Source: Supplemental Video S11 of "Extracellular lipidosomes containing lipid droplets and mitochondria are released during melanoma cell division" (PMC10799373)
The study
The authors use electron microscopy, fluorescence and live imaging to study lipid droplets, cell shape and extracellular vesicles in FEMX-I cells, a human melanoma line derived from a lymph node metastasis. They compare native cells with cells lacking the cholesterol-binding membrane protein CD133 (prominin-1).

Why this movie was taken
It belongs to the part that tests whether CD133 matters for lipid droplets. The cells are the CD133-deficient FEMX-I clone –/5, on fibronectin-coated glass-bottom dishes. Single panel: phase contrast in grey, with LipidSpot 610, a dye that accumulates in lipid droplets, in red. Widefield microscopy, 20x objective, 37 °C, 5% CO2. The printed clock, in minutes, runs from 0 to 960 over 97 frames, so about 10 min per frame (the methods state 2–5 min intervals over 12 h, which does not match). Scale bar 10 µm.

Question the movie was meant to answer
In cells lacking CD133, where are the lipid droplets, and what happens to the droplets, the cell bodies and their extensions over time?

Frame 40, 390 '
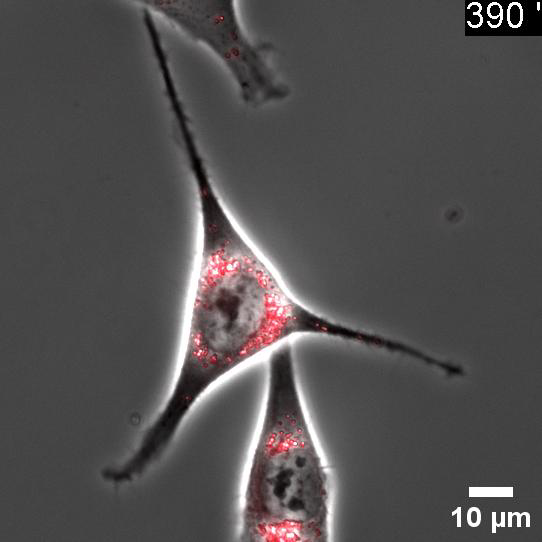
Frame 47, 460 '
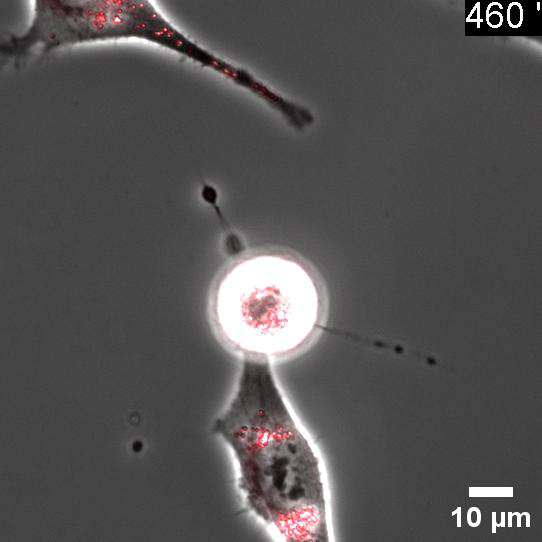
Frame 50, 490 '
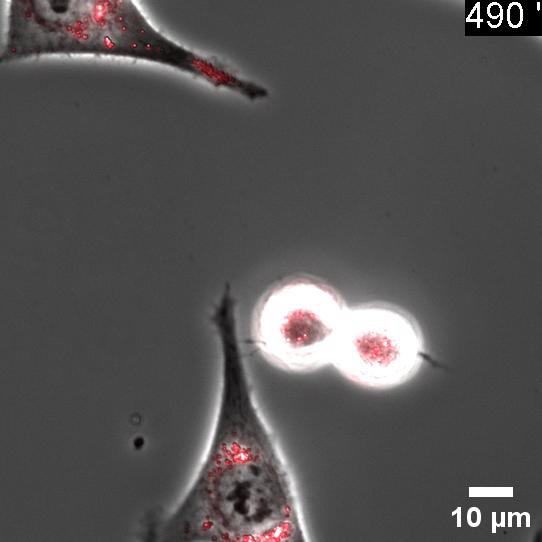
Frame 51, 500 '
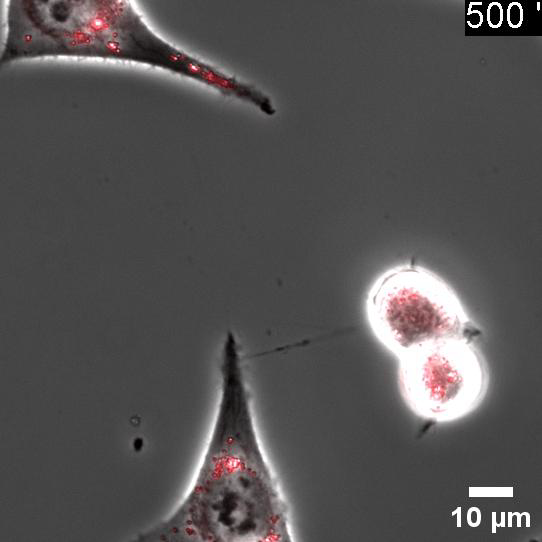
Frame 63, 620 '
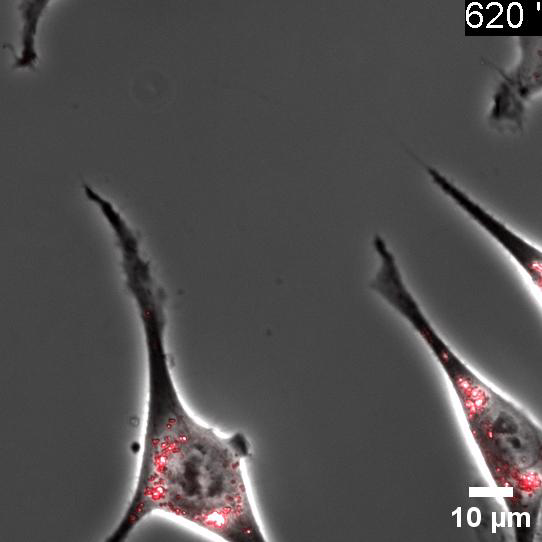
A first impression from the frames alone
A CD133-deficient cell makes a droplet-filled swelling on its retraction fibre at mitotic rounding. Seen: at 520 min droplets are strung along the process. At 540 the cell is round and its collapsed process carries a swelling with LipidSpot signal, which is gone by 550 with no labelled remnant in its place. Known: native cells shed droplet-loaded vesicles when extremities retract incompletely (PMC11776279). Inference: the machinery that makes such bulbs may survive without CD133, and cargo may depend only on whether droplets were in the process at rounding. Loss of CD133 could then lower droplet release indirectly through droplet position. The swelling may have been pulled back or have floated away.

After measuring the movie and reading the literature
Lipid-loaded swelling on one dividing CD133-deficient cell
In one dividing cell of a CD133-deficient melanoma clone, fat droplets lined up in a long arm were gathered into a swelling about 5 µm wide that was gone 10 minutes later, most likely pulled back into the cell, as the paper already shows for normal cells.

What is missing comes first. This is one event in one cell. Absorption of the swelling was not seen, CD133 was not imaged in this movie, the only other CD133-deficient movie contains no division, and no loaded vesicle was seen to be shed. Nothing here tests cause.

FEMX-I melanoma cells keep lipid droplets at the tips of long processes. At division these are withdrawn or, if withdrawal is incomplete, shed as droplet-filled vesicles. CD133-deficient cells are reported to keep droplets around the nucleus and to make droplet-poor vesicles.

The observation holds. From about 440 min one cell fills a process with droplets, nearly to the tip by 530 min. At 540 min it is round, with one swelling of about 5 x 4 µm on a thin fibre. The swelling is redder than any halo (95th percentile 57 against 8-9) and the fibre beyond it is unlabelled. At 550 min swelling and label are gone, the fibre runs unbroken through the site, and no free labelled body is in view. The cell then divides.

Absorption is the best reading, about 80%. The label's distal edge had moved about 21 µm cellward in one interval. Native swellings in S3 and S4 run down the fibre into the cell; the S4 one moves at about 1.9 µm/min, which would bring this one home in about 6 min. Against this, the S4 swelling lasts about 28 min and this one under 20, and red in the body falls rather than rises, although white clipping makes that unreadable. Loss into the medium remains possible.

Does cargo follow droplet position? In this movie 1 of 1 loaded process gave a loaded swelling, and 5 of 5 readable empty or near-empty ones gave unlabelled or barely labelled bulbs; a sixth was unreadable. One of the five held a droplet that was drawn in before the fibre beaded, so presence beforehand is not enough by itself. Three cells cannot establish a rule.

The nearest paper is the source itself. It reports resorption in native cells, droplets in many CD133-deficient vesicles, and the link to droplet relocation; its review calls CD133's role indirect. Figure 10D comes from this movie but ends before the event, and already shows droplets in this process without comment. The images of Figs S5 and S6 could not be opened. What is left as new is small: one live cell of the deficient clone that loaded a process and formed a native-looking mitotic swelling.

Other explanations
(a) Shed and floated off: about 17%. For: 10 min gap, debris drifts through the medium. Against: continuous fibre, no free labelled body; the vesicle shed in native S5 stays in place for about an hour to the end of the film.
(b) Halo, bleed-through or compression: <3%. Halo R-G 8-9 against 57; dark bulbs in this movie are not red.
(c) Residual or regained CD133 in this cell, explaining its droplet-rich process: perhaps 10%, compatible with the main explanation; cannot be tested without a stain.
(d) Bulb cargo independent of droplet position: disfavoured, not excluded. 1 of 1 loaded process gave a loaded swelling; 5 of 5 readable empty or near-empty processes gave unlabelled or barely labelled bulbs, but from only 3 cells. One of those five had a droplet that was withdrawn first, so droplet presence beforehand does not by itself fix the cargo.

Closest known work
PMC10799373 (source, opened): same line, same loaded swelling and resorption in native cells, and droplet-containing EVs from -/5. Left as new: one live -/5 cell that loads a process and forms such a swelling at rounding. PMC11776279 (same group's review, opened): incomplete retraction traps droplets, and prominin-1 acts "indirectly" through droplet relocation, which is essentially the reader's inference. Not opened, abstracts only: PMC11405016 (Prom1 and EV formation), PMC9106588 and PMC4910015 (adhesion loss and edge retraction in mitotic rounding); no droplets in these abstracts.

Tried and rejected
Halo or bleed-through as the red (rejected). Mass balance swelling to body: came out opposite to simple recovery, judged unreadable because of clipping. Free labelled body after frame 55: none, and the same search finds the swelling in frame 55. My first count of three control processes was incomplete; adding cell 1 right and the cell 3 lower processes gives five readable and one unreadable. My first resorption time for native swellings was not measured; it is replaced by the S4 track. Second -/5 movie: no division. Literature searches gave nothing closer than the source and its review.

